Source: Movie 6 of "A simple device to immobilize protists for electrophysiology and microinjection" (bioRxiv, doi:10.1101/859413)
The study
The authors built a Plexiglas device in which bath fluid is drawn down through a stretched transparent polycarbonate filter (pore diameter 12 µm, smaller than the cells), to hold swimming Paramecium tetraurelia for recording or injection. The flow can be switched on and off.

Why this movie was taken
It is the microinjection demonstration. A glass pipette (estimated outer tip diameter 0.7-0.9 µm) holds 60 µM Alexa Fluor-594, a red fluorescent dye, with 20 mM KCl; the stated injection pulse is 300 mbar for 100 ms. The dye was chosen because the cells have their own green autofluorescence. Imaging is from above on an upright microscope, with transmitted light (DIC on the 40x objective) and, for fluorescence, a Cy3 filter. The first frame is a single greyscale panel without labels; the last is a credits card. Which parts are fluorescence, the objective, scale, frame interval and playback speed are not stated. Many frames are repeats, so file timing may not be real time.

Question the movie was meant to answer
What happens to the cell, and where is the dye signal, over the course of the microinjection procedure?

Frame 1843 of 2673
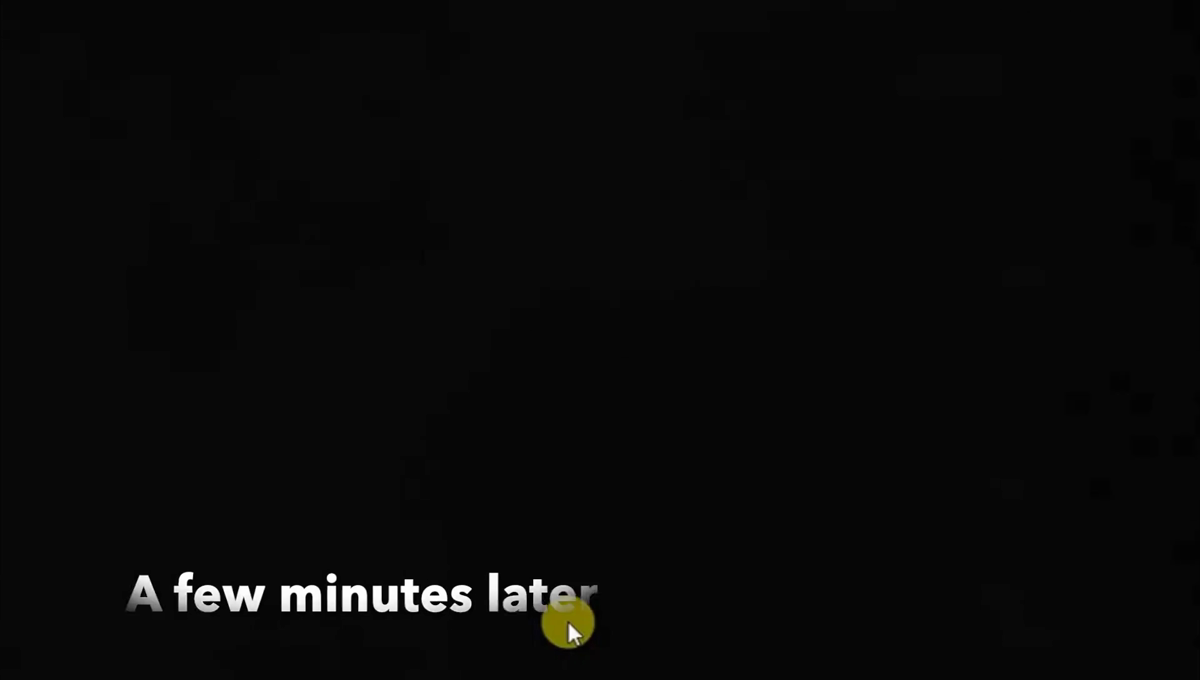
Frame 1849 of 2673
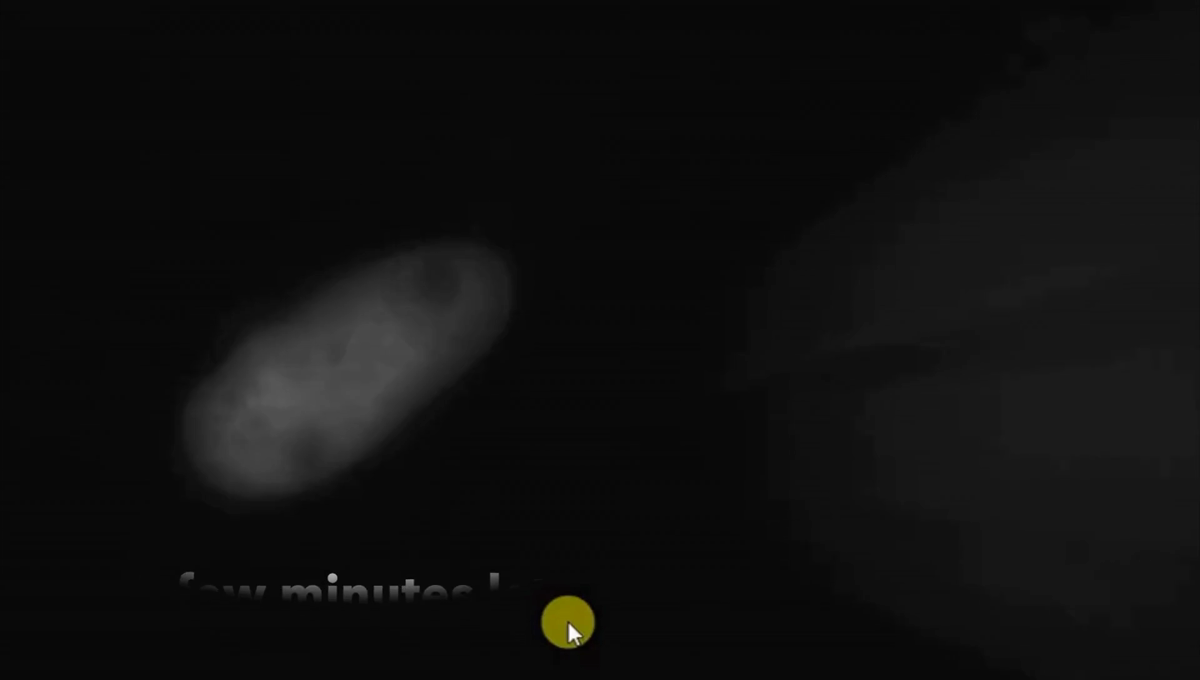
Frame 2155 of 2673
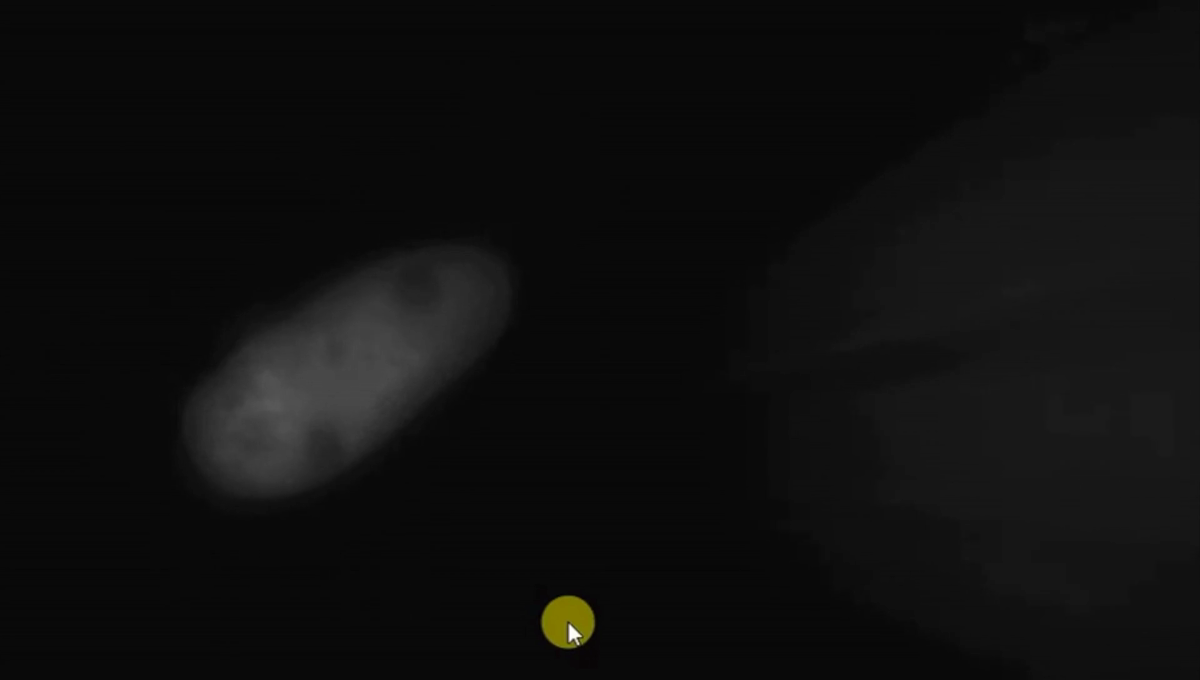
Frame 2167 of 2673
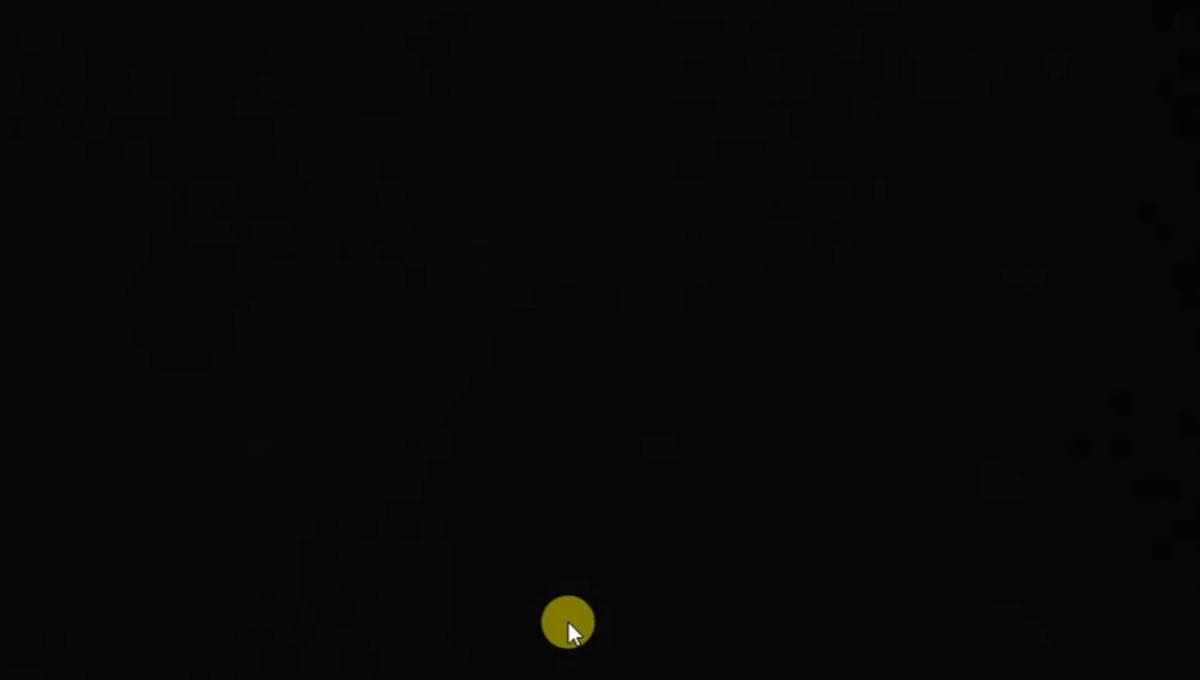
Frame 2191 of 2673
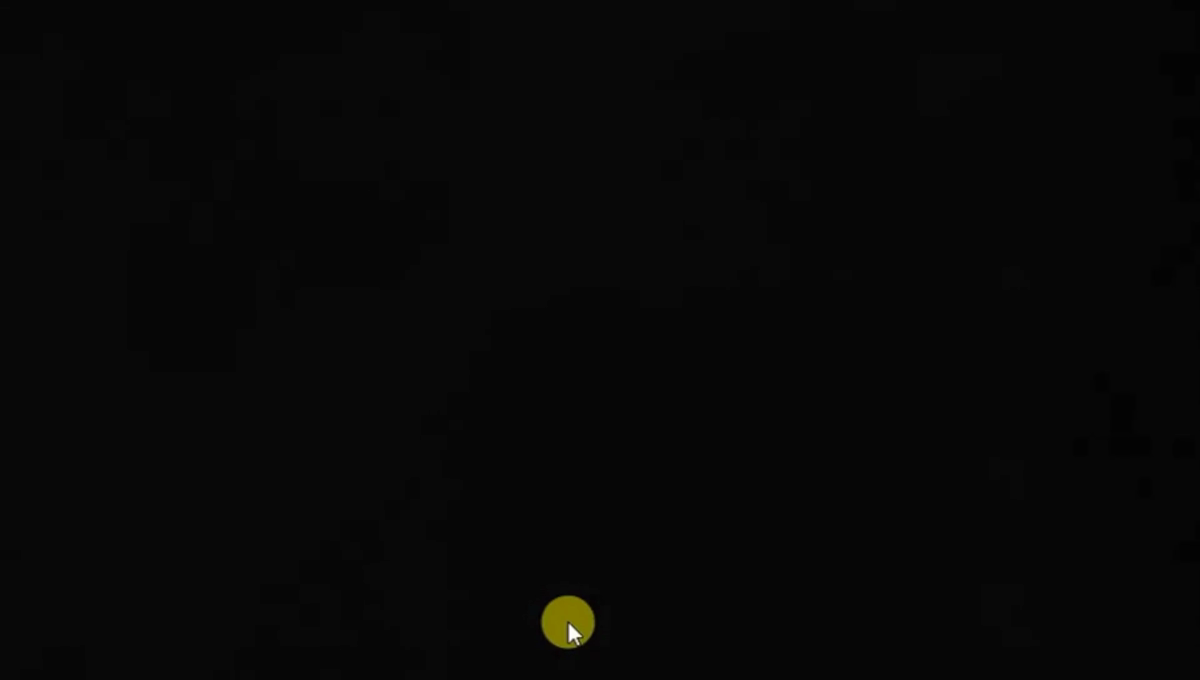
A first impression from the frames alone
Dye-poor bodies drift in opposite directions along the cell axis after injection. Frames show: both dark bodies move steadily toward mid-cell along opposite flanks while the outline and a fainter mid-cell spot stay put. Stage shift or whole-cell sliding would move everything together. Rolling would mainly move features across the long axis, not along it. Established: cyclosis carries food vacuoles around the cell. Inference: a slow circulation persists, or has restarted, minutes after puncture, and dye exclusion makes it visible without labelling the vacuoles. Only two bodies move, and only by small distances.

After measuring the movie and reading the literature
Two bodies drift oppositely inside injected Paramecium
Minutes after dye was injected into one pinned Paramecium, two undyed round bodies inside it moved slowly in opposite directions along its two sides while the cell outline stayed put, which fits, but does not prove, the ordinary cytoplasmic circulation long known in this organism.

The deciding tests cannot be run from this file: there is no z-stack, known frame interval, inhibitor, flow on/off comparison or second injected cell. What follows concerns one cell.

A Paramecium injected with red dye and freed from the pipette shows rounded dark bodies that exclude the dye. The first reader saw two of them drift in opposite directions along opposite flanks. The pixels confirm it for 2 of 2 bodies. Over frames 1851-2161 the upper moved about 20 px and the lower about 17 px, mainly along the axis and in opposite senses, by two methods. Two other spots stayed within about 3 px, and a left-end patch could not be tracked. With scale from Figure 3B this is about 5-6 um. The upper body also moved 7.6 px across the axis and started slowly.

The cell as a whole did not move. Its outline and ends were fixed, and 5 of 7 cortical or end patches stayed within 2 px between transmitted-light images bracketing the block. The other two matched poorly, one with a displaced best match. Sliding is very unlikely; rolling and focus change are unlikely but not excluded.

The likeliest explanation is cyclosis, the slow circulation that carries food vacuoles. A granular round body lies near the lower body's last position in later transmitted light, which suggests a vacuole. Neither vacuole identity nor the driving mechanism was tested.

"Restarted" is not supported. With the pipette in but before the dye pulse, one ring-shaped vesicle moved 13 px while a nearby granule stayed; after the pulse, 1 of 2 dark bodies moved 21 px, the other about 7 px. Motion before impalement is unseen.

Evidence against also includes a patch beside the presumed lower vacuole that moved only 2 px in 160 later frames, a low-quality lower-flank match pointing the opposite way and two nearly still interior patches, and a still neighbour. The neighbour is a weak control because pores beneath it dominate matching. Three of five other movies were opened; none gave a clean test.

The paper's text does not mention internal motion. Figure 3B shows both dark bodies without comment and calls the cell freely swimming, although the matching block shows it stationary. Rotational, microtubule-based streaming in Paramecium bursaria is in print, as are streaming-borne digestive vacuoles in immobilised cells. What remains new is a single injected P. tetraurelia with two moving dye-poor bodies: real, but ordinary.

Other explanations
Stage shift, sliding or in-plane rotation: against, fixed outline, fixed ends, 0 px bath pore; about 2%. Rolling about the long axis: against, 5 of 7 cortical patches within 2 px; for, the upper body also moved 7.6 px across the axis and one bottom patch did not match in place; about 6%. Focus drift or slow tilt: against, opposite 17-20 px shifts with fixed outline and similar upper body area (1003-1094 px); for, the lower body's area changed from 718 to as much as 880 px; about 6%. Compression artefact: two methods and both halves agree; about 2%. Pump flow or injected volume settling, not cell motors: flow state in this block is not stated; motion before the pulse argues against volume settling only; about 7%. Contractile vacuoles: fixed sites, fill and empty (established knowledge); about 3%.

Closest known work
Nearest: PMC2131778 (opened): interphase Paramecium bursaria shows constant-direction rotational, microtubule-based streaming carrying granules, algae and carmine; pressure or nocodazole arrests it. Same: directed transport of internal bodies in Paramecium. Differs: species, no injection, no dye exclusion; mechanism tested there and not here. PMC11839807 (opened by passages): digestive vacuoles carried by streaming in glue-immobilised P. bursaria; no injection. PMC9946239 (opened by keyword): same device used for electrophysiology; no streaming passage returned. PMC8208649 (opened by keyword): mentions food vacuoles in a drawing only. Left as new: one P. tetraurelia cell in which two dye-excluding bodies are seen moving after microinjection. No mechanism or general claim is new.

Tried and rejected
Transmitted-light flow maps: mostly near zero, but cortex and filter pores seen through the cell dominate, so this neither shows still cytoplasm nor makes the neighbour a strong control. Mid spot used only as a camera reference, since it may be fixed to the cortex. Left-end body: two tracks jumped. Block tracking in Movies 3-5: no interpretable circulation. Linking the pre-pulse ring to the post-pulse body as one vacuole: unproven across the cut. A dye-diffusion clock would need an assumed diffusion constant and was not used. Correction to the earlier draft: 5, not 4, cortical patches matched well.

